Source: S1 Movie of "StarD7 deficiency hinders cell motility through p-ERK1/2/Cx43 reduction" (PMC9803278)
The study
The authors use HTR-8/SVneo cells, a non-tumoral, migratory, immortalized human trophoblast line, to ask what the lipid transfer protein StarD7 does in cell migration and whether the gap junction protein connexin 43 (Cx43) is involved. They compare control cells (shC) with cells stably silenced for StarD7 (shD7), and scratch confluent monolayers to make a wound.

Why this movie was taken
It is the control of a set of three. Here shC cells, carrying the control shRNA vector, were transfected with EV-GFP, a plasmid that expresses GFP without Cx43. Green is GFP, which marks transfected cells; untransfected cells are not labelled. Single panel. The white dashed line is a fixed reference; the cell-free wound space is to its left. Live imaging on an IN Cell Analyzer, one picture every 15 min for 120 min (9 frames, time printed at top left). Individual cells at the front were tracked manually, using the cell border as the reference mark. No scale bar is visible in the frames shown.

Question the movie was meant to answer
Does a control cell at the wound edge change position or shape over two hours, and if so in which direction and how far?

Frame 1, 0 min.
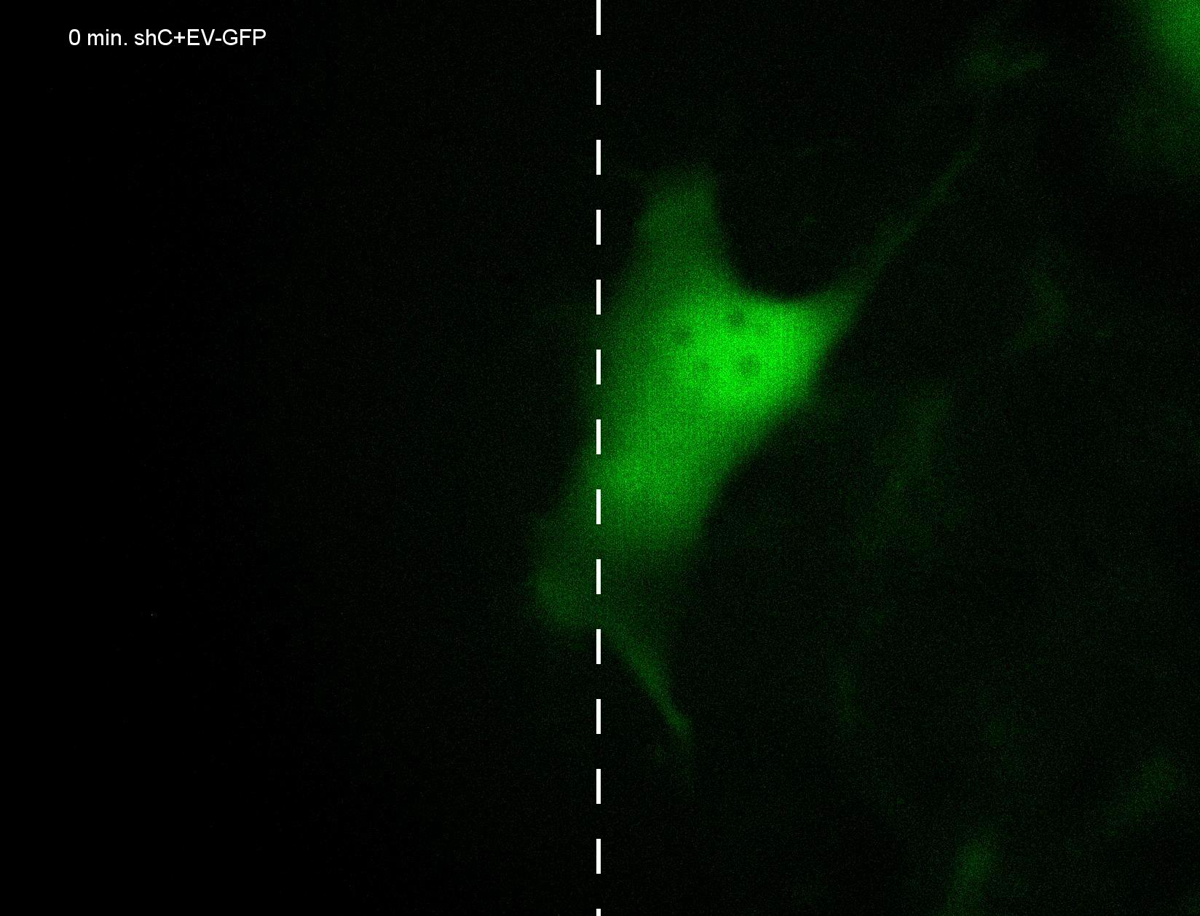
A trophoblast at the edge of the scratch sits with open space on one side and the monolayer on the other, already spread and apparently polarized toward the gap. HTR-8/SVneo cells derive from the invasive trophoblast of early placenta. In migrating cells generally, actin polymerization pushes out a thin lamella, new adhesions anchor it, and myosin contraction pulls the nucleus and rear forward. StarD7 carries phosphatidylcholine, notably to mitochondria, and Cx43 builds gap junctions and can also influence the cytoskeleton. This control keeps normal StarD7 and receives GFP without extra Cx43, so it sets the baseline motility for the silenced cells.

Soluble GFP fills the cytosol and nucleus, so its brightness roughly follows cell thickness. The thick nuclear region, with dark spots that are probably nucleoli excluding GFP, lies toward the monolayer, while thin, dim cytoplasm spreads toward the wound and one lobe already crosses the reference line. A long, tapered process runs back among the neighbours, and a shorter one trails beside the front lobe; both are probably adhesion-anchored tails, with concave margins between them suggesting tension. Neighbours are mostly faint or unlabelled, so contacts cannot be judged. One frame shows polarity, not movement.

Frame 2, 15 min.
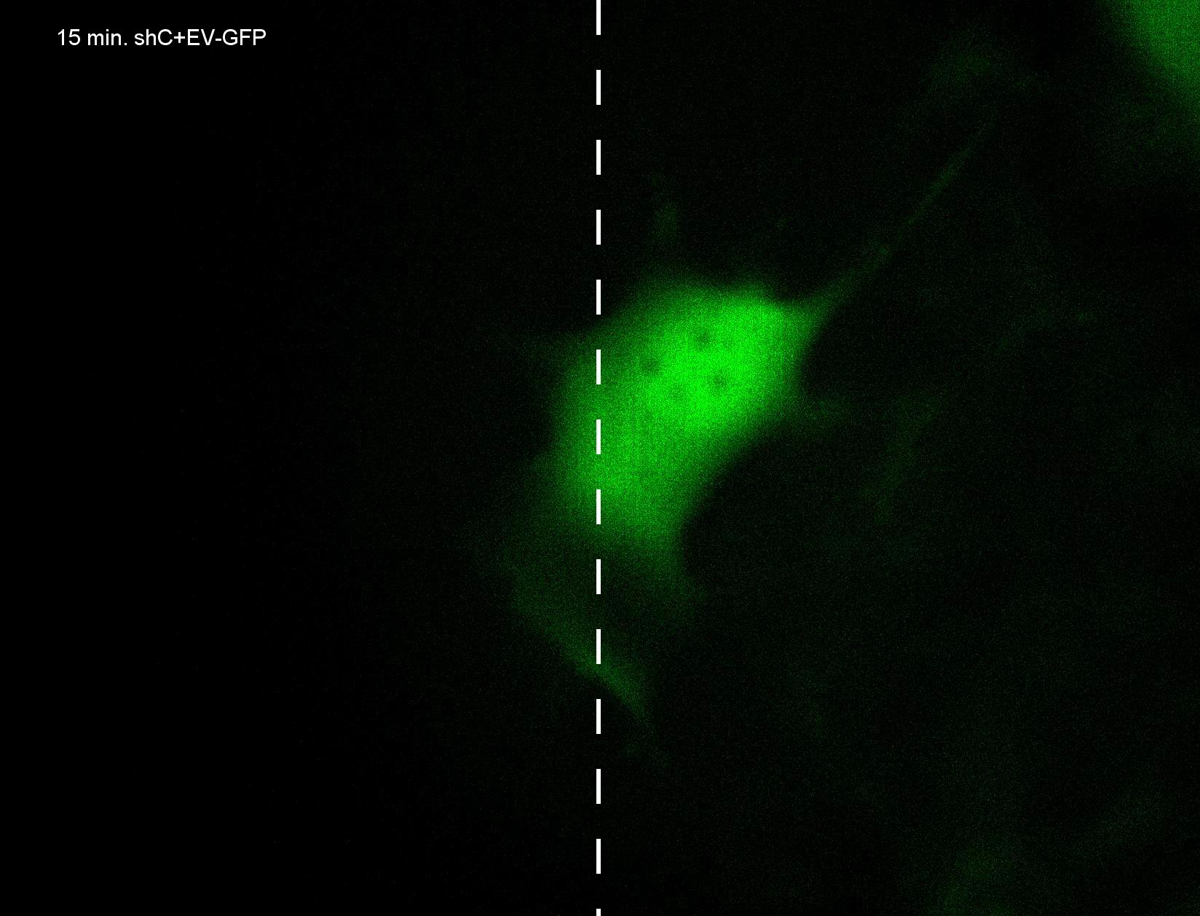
The cell is reorganizing and shifting toward the wound: it has given up one of its side protrusions while its body advances. The broad lobe that reached along the wound edge at 0 min has collapsed within 15 min, leaving a faint strand that is probably a retraction fibre. This suggests its adhesions let go and myosin tension pulled the cytoplasm in, so the GFP-rich body looks rounder and probably thicker. The nucleus, followed by its nucleoli, moves obliquely toward the gap by roughly a fifth of its length, and thick cytoplasm now crosses the line.

At the front, a faint spike points into the gap and a thin, dim lamella joins the former front lobe to the short process, consistent with new spreading. The long rear tail has thinned but still holds, supporting its reading as an anchored, stretched tail. A labelled neighbour also shifts wound-ward, so sheet movement or stage drift may add to the displacement, but neither explains the shape change.

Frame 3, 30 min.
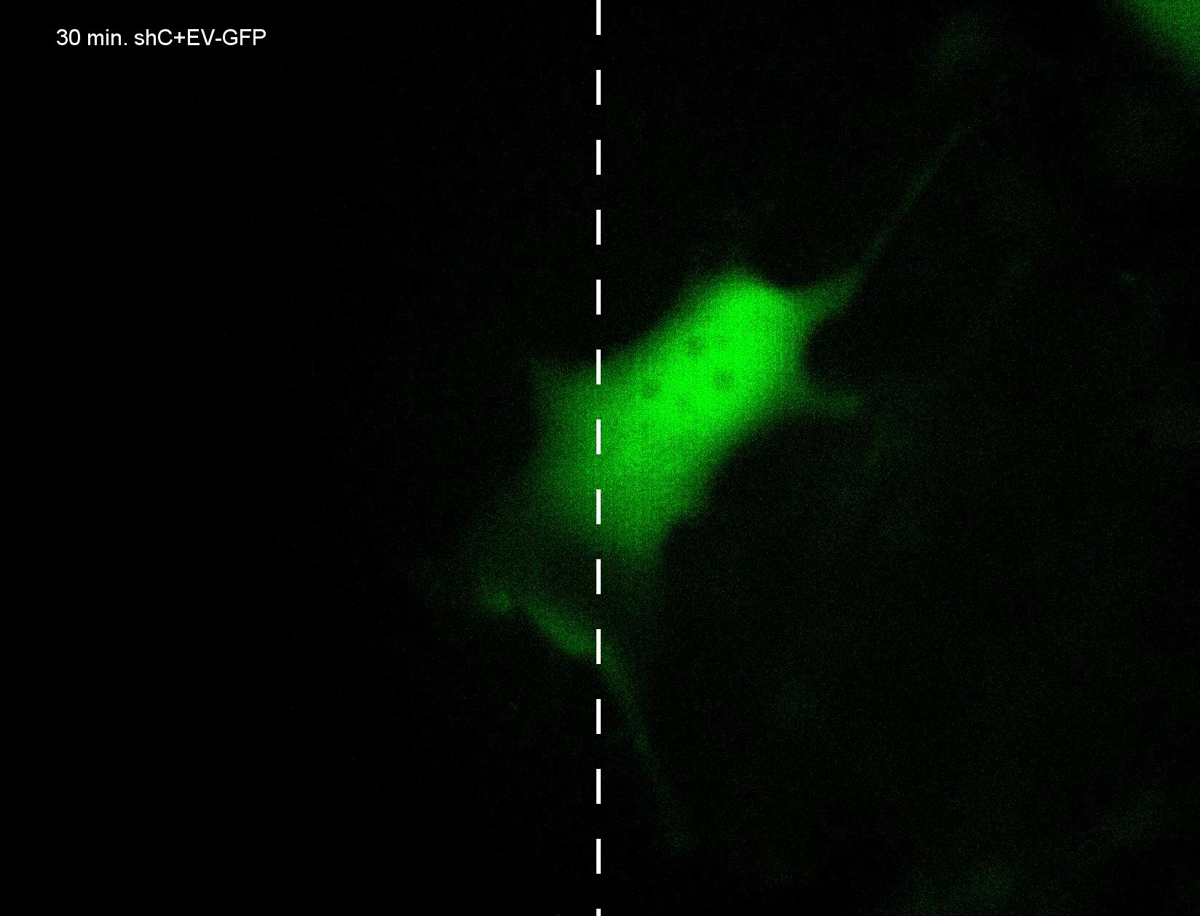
The cell is now stretching along an oblique axis into the gap while its nucleus nearly stalls, so this interval is mostly front spreading and reshaping rather than net translocation. The body's shoulder, where the old lobe had collapsed, draws in. On the side of the short process, thin cytoplasm reaches slightly farther past the line, probably through continued actin-driven protrusion. The nucleus turns instead of advancing: its nucleoli keep their spacing but swing together by about 20 degrees, while their centre hardly moves wound-ward. This is rotation rather than deformation, and it swings the row of nucleoli toward the cell's new long axis, probably because the cytoskeleton around the nucleus is realigning.

A brighter ridge along the lamella's side margin is probably a thickened or folded edge, continuous with a strand that now extends farther back along the wound edge. Behind the nucleus, the long tail persists with a broader base and a second, short tail becomes distinct. These rear attachments may be holding the nucleus back until they release. The labelled neighbour does not continue wound-ward, so sheet movement or drift is unlikely to explain this frontal spreading.

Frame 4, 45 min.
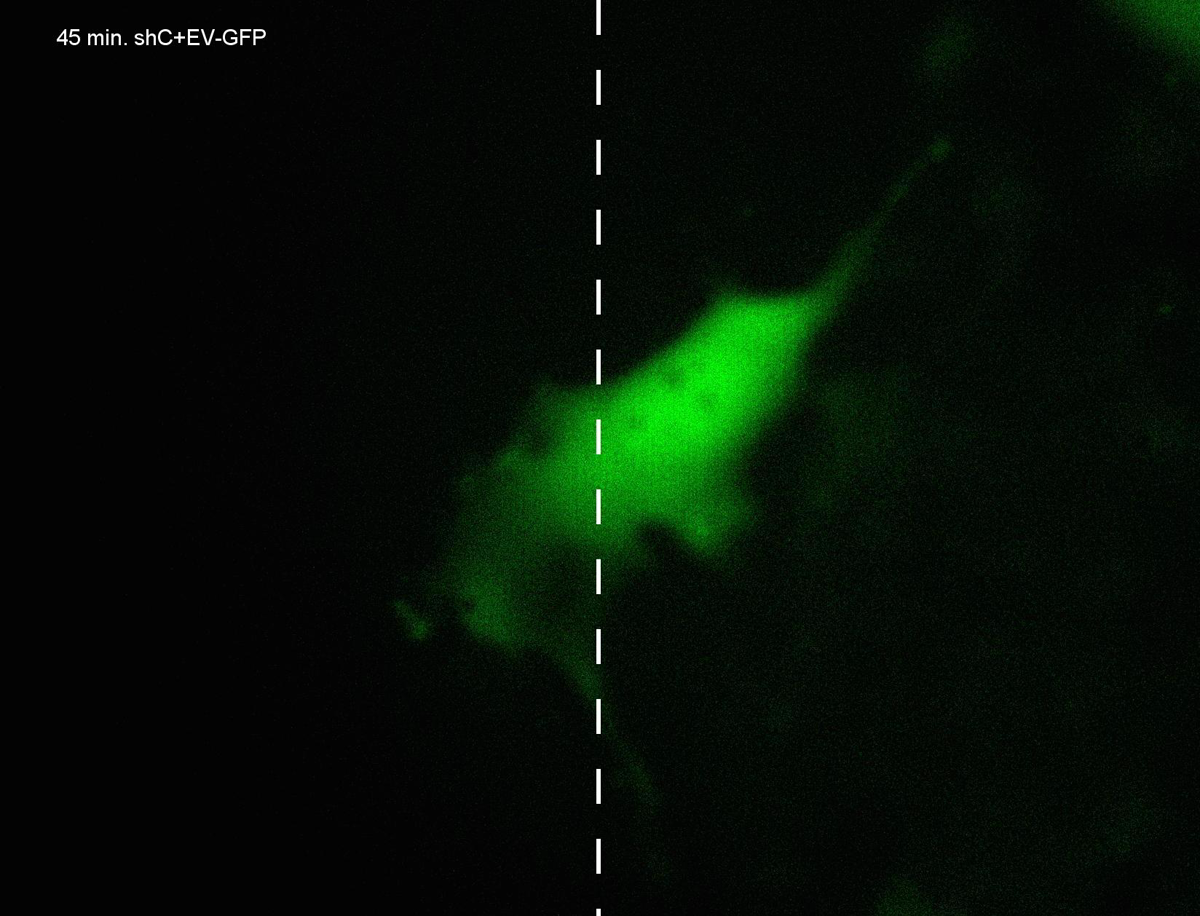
The cell has gone from mainly reshaping its front to moving its nucleus as well, which is consistent with the earlier idea that rear attachments were holding it back. The second short tail has disappeared, probably through adhesion release and myosin-driven retraction, and the nucleoli advance together by roughly a fifth of a nuclear length. Their path runs more along the wound edge than into the gap, following the cell's long axis. The long tail remains, but its visible tip has drawn back slightly and its base has thickened, so the rear is probably shortening while still attached.

Ahead, the lamella fills with more GFP-containing cytoplasm and extends farther into the gap. Its ragged edge and brighter patches suggest ruffling; a separate-looking patch beyond it may be joined by cytoplasm too thin to see. A new lobe on the flank shows that protrusion is not confined to the front. The trailing strand along the wound edge loses cytoplasm and its bright part draws back, but a faint thread still reaches about as far as before, so its far end has probably stayed attached as a retraction fibre.

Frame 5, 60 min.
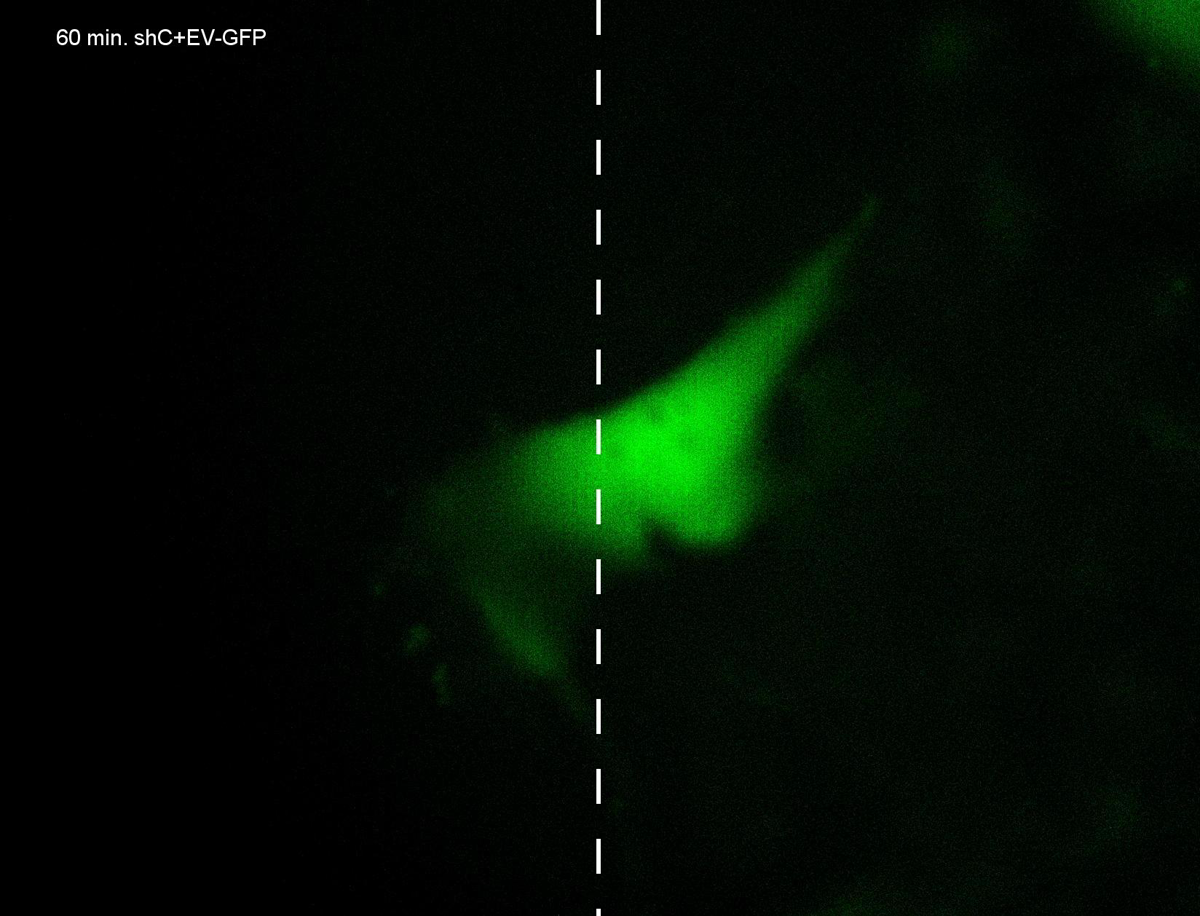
The cell is now hauling in its rear: the tip of the long tail has slid well toward the body, and the former blunt shoulder behind the nucleus has smoothed into a broad taper. This fits adhesion release or sliding at the tail, with myosin contraction pulling cytoplasm forward. The nucleoli take another step, at least as large as the last and still more along the wound edge than into the gap, while thick cytoplasm advances farther past the line.

The front is being remodelled rather than simply extended. Its ragged upper margin becomes smooth and taut, and a faint lamella reaches slightly farther into the gap there, but the lower front draws in to a thickened ridge as the trailing strand shortens. Patches beyond that edge stay nearly in place, so they may be membrane remnants or parts of a very thin lamella still attached to the substrate. The flank lobe has rounded and filled with GFP-containing cytoplasm, probably taking up some of the material displaced from the rear.

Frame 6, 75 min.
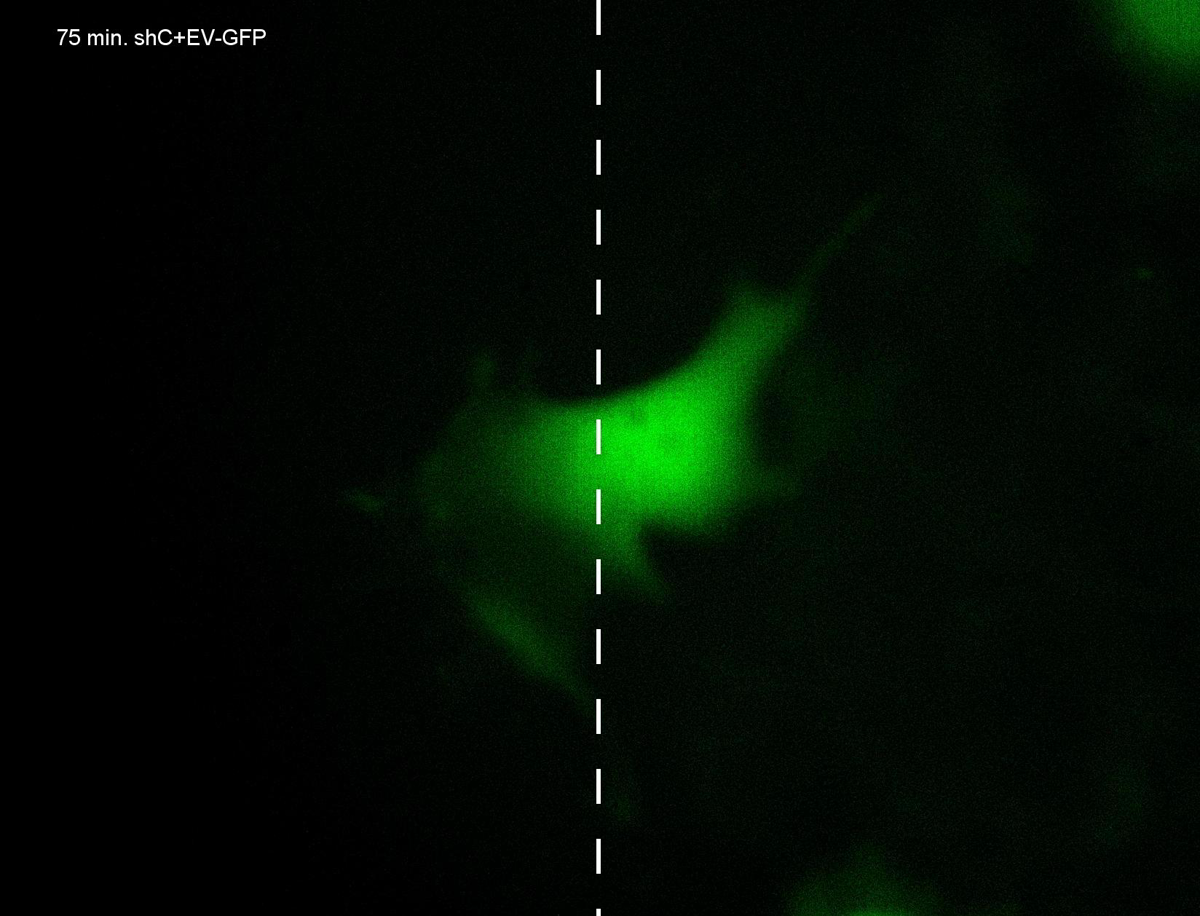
The cell is now emptying its rear into the body and carrying its nucleus straight into the gap. Most of the long tail's cytoplasm has withdrawn to a blunt stump, leaving a thin strand whose tip has hardly moved. This is probably a retraction fibre still stuck to the substrate, so the rear has pulled in without fully detaching. The fixed tip also argues against stage drift, since the nucleoli shift together by roughly a seventh of a nuclear length, almost perpendicular to the wound edge rather than along it as before.

The lamella fans out at its upper margin, where small projections replace the taut edge, and a faint patch appears ahead of it, suggesting renewed exploratory protrusion. The rounded flank lobe has flattened, while short points now extend backward on that side; these may be new tethers or remnants of its retraction. The lower ridge has thinned, and the patches beyond it are gone, so they were transient.

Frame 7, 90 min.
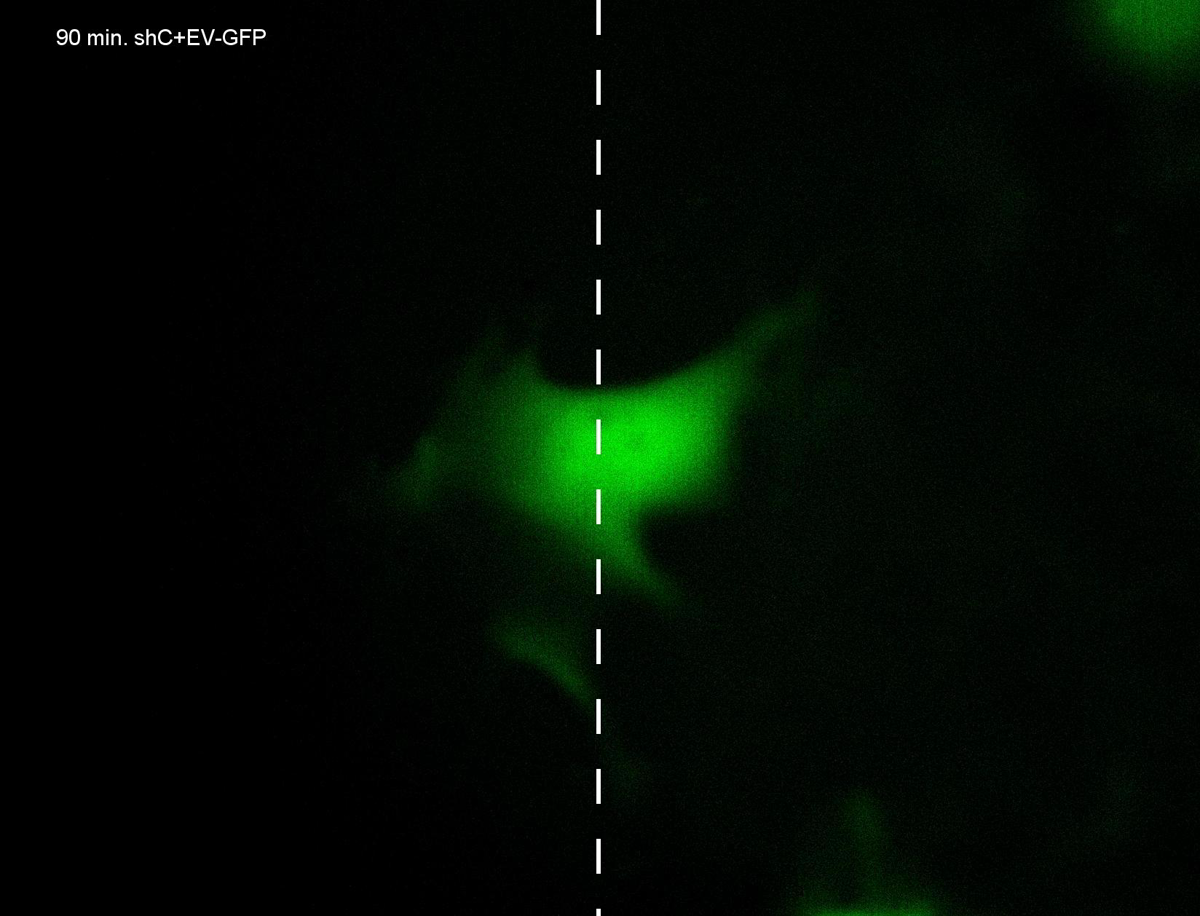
The cell is now translocating as a unit: most of its long rear anchor has gone, and its nucleus moves straight into the gap. The thin strand whose tip held at 75 min is no longer visible, so that attachment has probably let go, and the blunt stump has emptied into a short, slender taper. The taper's tip lies about where the stump had ended, so part of the rear probably still adheres there while the body is drawn away from it. The short backward points beside it have withdrawn. The two nucleoli that can be followed advance together by a fifth to a quarter of a nuclear length, twice the previous step, and one now sits on the reference line. The flank process has kept its tip roughly in place as the body moves past, deepening the notch behind it. It is therefore probably an adhesive tether, and its fixed tip argues against drift, although the labelled neighbour also moves wound-ward.

The front is narrowing its effort. GFP-containing cytoplasm fills the upper corner behind pointed projections, and a brighter patch, possibly a ruffle, forms at the leading tip. The lower lamella has thinned to a faint sheet that still joins the body to its ridge, so this side is losing cytoplasm without having detached.

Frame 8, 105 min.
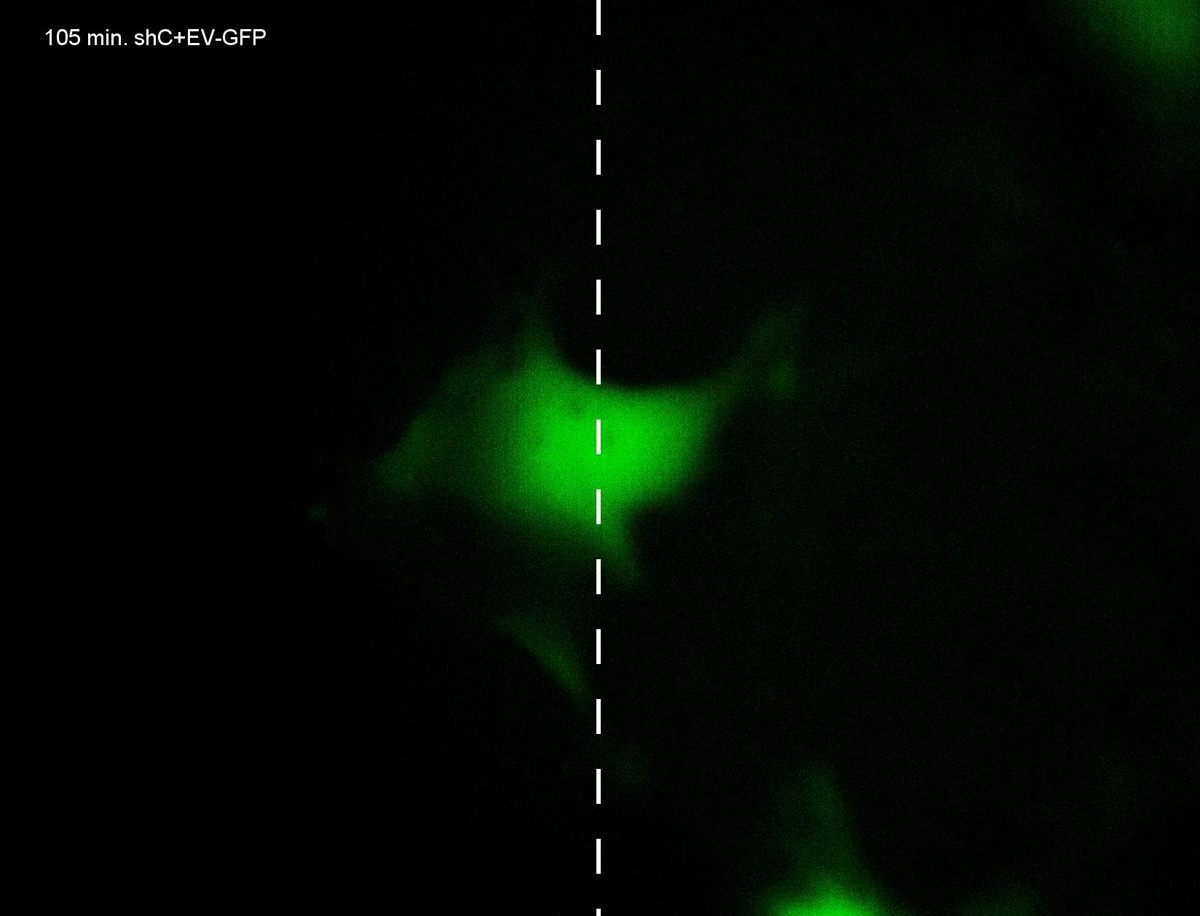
The cell is still translocating as a unit: its nucleus takes another step almost straight into the gap, while the leading tip gains little ground. The nucleoli advance by roughly a fifth of a nuclear length. Two of the three now lie beyond the reference line and the third is on it, so about half or more of the nucleus has crossed.

The rear taper is being stretched as the body leaves: its tip has drawn in only slightly while its neck thins and its end splays into a small knob, which suggests a residual adhesion. The flank tether does give way, shortening as its tip moves wound-ward, probably by adhesion sliding or release under myosin tension.

At the front, GFP-rich cytoplasm fills the base of the upper projection, which lengthens along the wound edge, while the neighbouring faint points merge into a smoother margin. The lower ridge stays in place but dims, still joined to the body by a thin sheet, so cytoplasm is probably draining from it. A second labelled cell, farther along the edge, moves wound-ward and pushes out a protrusion of its own, while the first labelled neighbour hardly moves. These unequal movements and the stationary ridge argue against drift.

